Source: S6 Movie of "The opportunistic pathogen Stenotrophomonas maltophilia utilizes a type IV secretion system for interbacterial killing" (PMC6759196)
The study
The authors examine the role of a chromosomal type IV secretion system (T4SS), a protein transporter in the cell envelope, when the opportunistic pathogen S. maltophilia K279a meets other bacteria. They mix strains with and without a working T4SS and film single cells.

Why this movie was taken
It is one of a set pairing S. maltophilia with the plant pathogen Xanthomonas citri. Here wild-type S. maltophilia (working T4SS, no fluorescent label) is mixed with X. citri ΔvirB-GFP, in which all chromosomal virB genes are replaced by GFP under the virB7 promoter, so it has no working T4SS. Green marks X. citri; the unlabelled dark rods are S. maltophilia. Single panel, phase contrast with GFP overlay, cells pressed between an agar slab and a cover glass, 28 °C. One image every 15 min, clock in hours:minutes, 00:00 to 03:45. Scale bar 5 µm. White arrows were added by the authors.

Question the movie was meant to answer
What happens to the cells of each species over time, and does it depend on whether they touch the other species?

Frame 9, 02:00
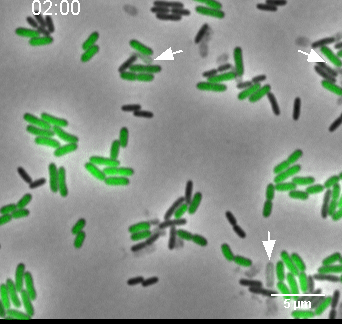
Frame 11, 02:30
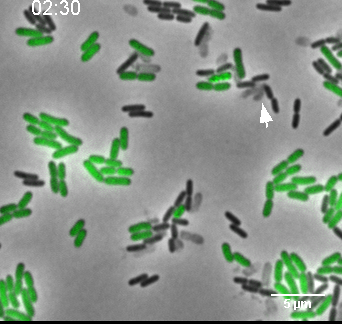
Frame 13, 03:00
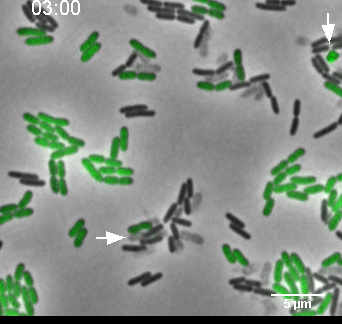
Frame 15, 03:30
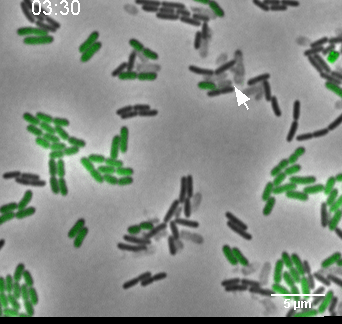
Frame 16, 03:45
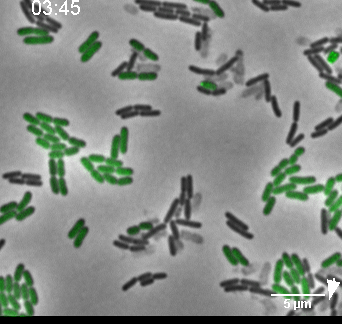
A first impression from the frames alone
Dying X. citri seem to lose volume as they shorten, which simple wall loss would not predict. The hemmed-in X. citri goes from a rod about 2.5 µm long to a compact body near 1 µm in about 30 min, with brighter GFP and no visible burst. A cell that only loses its peptidoglycan should become a sphere of equal or larger volume. A sphere of about 1 µm would hold clearly less than a rod of that length and ordinary width. Two other victims also shorten by about a fifth to a quarter while still rod-like. Inference: water or solutes leave before GFP escapes, which points to membrane permeabilisation or controlled cytoplasmic shrinkage alongside, or instead of, wall cutting. Depth is not measured, and an unseen division in the crowd could have shortened the starting cell.

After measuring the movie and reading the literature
Attacked bacteria shorten and keep their GFP
In five attacked Xanthomonas cells followed in this movie, all shortened or rounded up while keeping their green protein, and three of them also appeared to lose about a quarter of their volume, but depth was never measured, one clear cell in another movie rounded without loss, and the cause is untested.

What could not be tested comes first: no depth, membrane dye, wall label or effector mutant exists in these movies, so neither true volume nor mechanism is measured.

The shape change is real. At the upper-right edge, a green Xanthomonas rod among Stenotrophomonas shortens slightly, then becomes a compact block within one 15-minute interval and stays bright to the end; it is not seen to lyse. Fitted length falls from 2.63 to 1.28 um and width grows from 0.67 to 0.92 um. Total GFP is about unchanged, which argues against a lost daughter. Five of five victims I followed here shortened with GFP kept, and four then lost it. I chose them because they changed shape, so this is not a rate; some victims went from rod to ghost between frames.

Volume is less secure. Assuming round cross-sections, the target fell 24%, but heavier blur correction reduces this and finally reverses it. Three of five cells here fell beyond the 8% seen in living cells at every plausible blur. The best case shortened from 2.86 to 2.12 um with no change in width, in phase as well as GFP. Two were within error. In S9 the one measurable cell showed no loss: GFP suggests a gain, though clipped, and phase about no change. That leaves three of six. GFP brightness does not settle it: a thicker cell looks brighter, and totals drifted by up to 26% in one victim.

Four isolated living cells never shortened in 18 frame steps; no healthy touching cell was measured. In S7, where Stenotrophomonas lacks VirD4, no compact bright cell appears in 19 frames. Rounding therefore depends on the secretion system; for rod-like shortening in S7 I have only inspection by eye.

The mechanism stays open. Losing wall tension could itself shrink a cell (inference). The same group later showed that one unrestrained wall hydrolase turns X. citri rods into spheres as a DNA dye enters, so wall cutting and leakage arrive together. Shortening on permeabilisation is known in E. coli under LL-37.

The source paper counts lysis and arrows such cells in Fig 2, without describing rounding or volume in the passages read. This is a new case of a known kind. The small remainder is a possible pre-lytic volume fall in some T4SS victims, which fast 3D imaging with a membrane dye and single-effector mutants would confirm or remove.

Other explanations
1. Wall loss at constant volume, apparent loss from geometry (about 30% as the explanation of the whole pattern). For: depth unmeasured in cells pressed under glass, sign of the target's change depends on blur, S9 cell shows no loss, E2 and E3 within error. Against: E4 shortens at constant width; E1 falls at all three blurs. A taller cross-section would still rescue it.
2. Membrane permeabilisation leading in some cells (about 20%, overlaps the main explanation). For: LL-37 shortens E. coli as membranes are permeabilised; the source predicts lipases as well as wall hydrolases; E4 stays a rod. Against or missing: no dye, and rounded cells argue the wall also fails.
3. Plasmolysis inside a full-length wall (about 10%). For: patchy GFP in E3 and E4. Against: phase-dark body shortens with GFP in E4. A faint empty envelope cannot be resolved.
4. Unseen division (about 5% for the target). For: narrowing at frame 12, two-lobed body at 13. Against: total GFP kept and projected area down 31%. Stacked daughters not excluded. E1 had just divided from its sister, so its starting length carries extra error.
5. Display scaling, bleaching, focus (about 3% for length; likely for part of the brightness changes).

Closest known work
Nearest: PMC10933484 (opened). Same group and species: X. citri lacking the immunity protein for T4SS wall hydrolase X-TfeXAC2609 turns from rods to spheres, coinciding with propidium iodide entry, called spheroplasts. Same shape change; differs in being self-intoxication by one effector, with no volume in the passages read. PMC5509375 (opened): E. coli under LL-37 shortens on outer- and inner-membrane permeabilisation, put down to osmolyte loss. Same shrink-then-die order; different attacker and species. PMC3869158 and PMC8372035 (openings only): cytoplasmic GFP loss in E. coli lysis; turgor and shape in beta-lactam lysis. PMC6759196 (source, opened): lysis scoring only. Left as new: only the estimate, in 3 of 6 cells, of pre-lytic volume fall in T4SS victims; not found in searches 29, 31, 34, 35, 38, which were limited.

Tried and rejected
Watershed segmentation merged touching cells; replaced by multi-capsule fits. First 'live' coordinates in a check were wrong and were redone in a check. Blur of 2.0-2.4 px gave implausibly thin rods; at 2.0 the target appears to gain 18%, which goes against the reading. S9 lower-right cell gave unstable widths and volumes (0.31, 0.57, 0.36 um3) and was left out of the counts; it does not show a clear loss. S9 right-cell GFP is clipped, so phase was used as a check. Automatic phase lengths at target frames 10-11 and E4 frame 10 ran into touching cells. The compact-bright detector missed the target at frame 13 and the rod-like victims E2-E4, so its zero in S7 tests rounding only; rod-like shortening in S7 was judged by eye, not tracked. No non-lysing cell in contact with wild-type attackers was measured as a control.

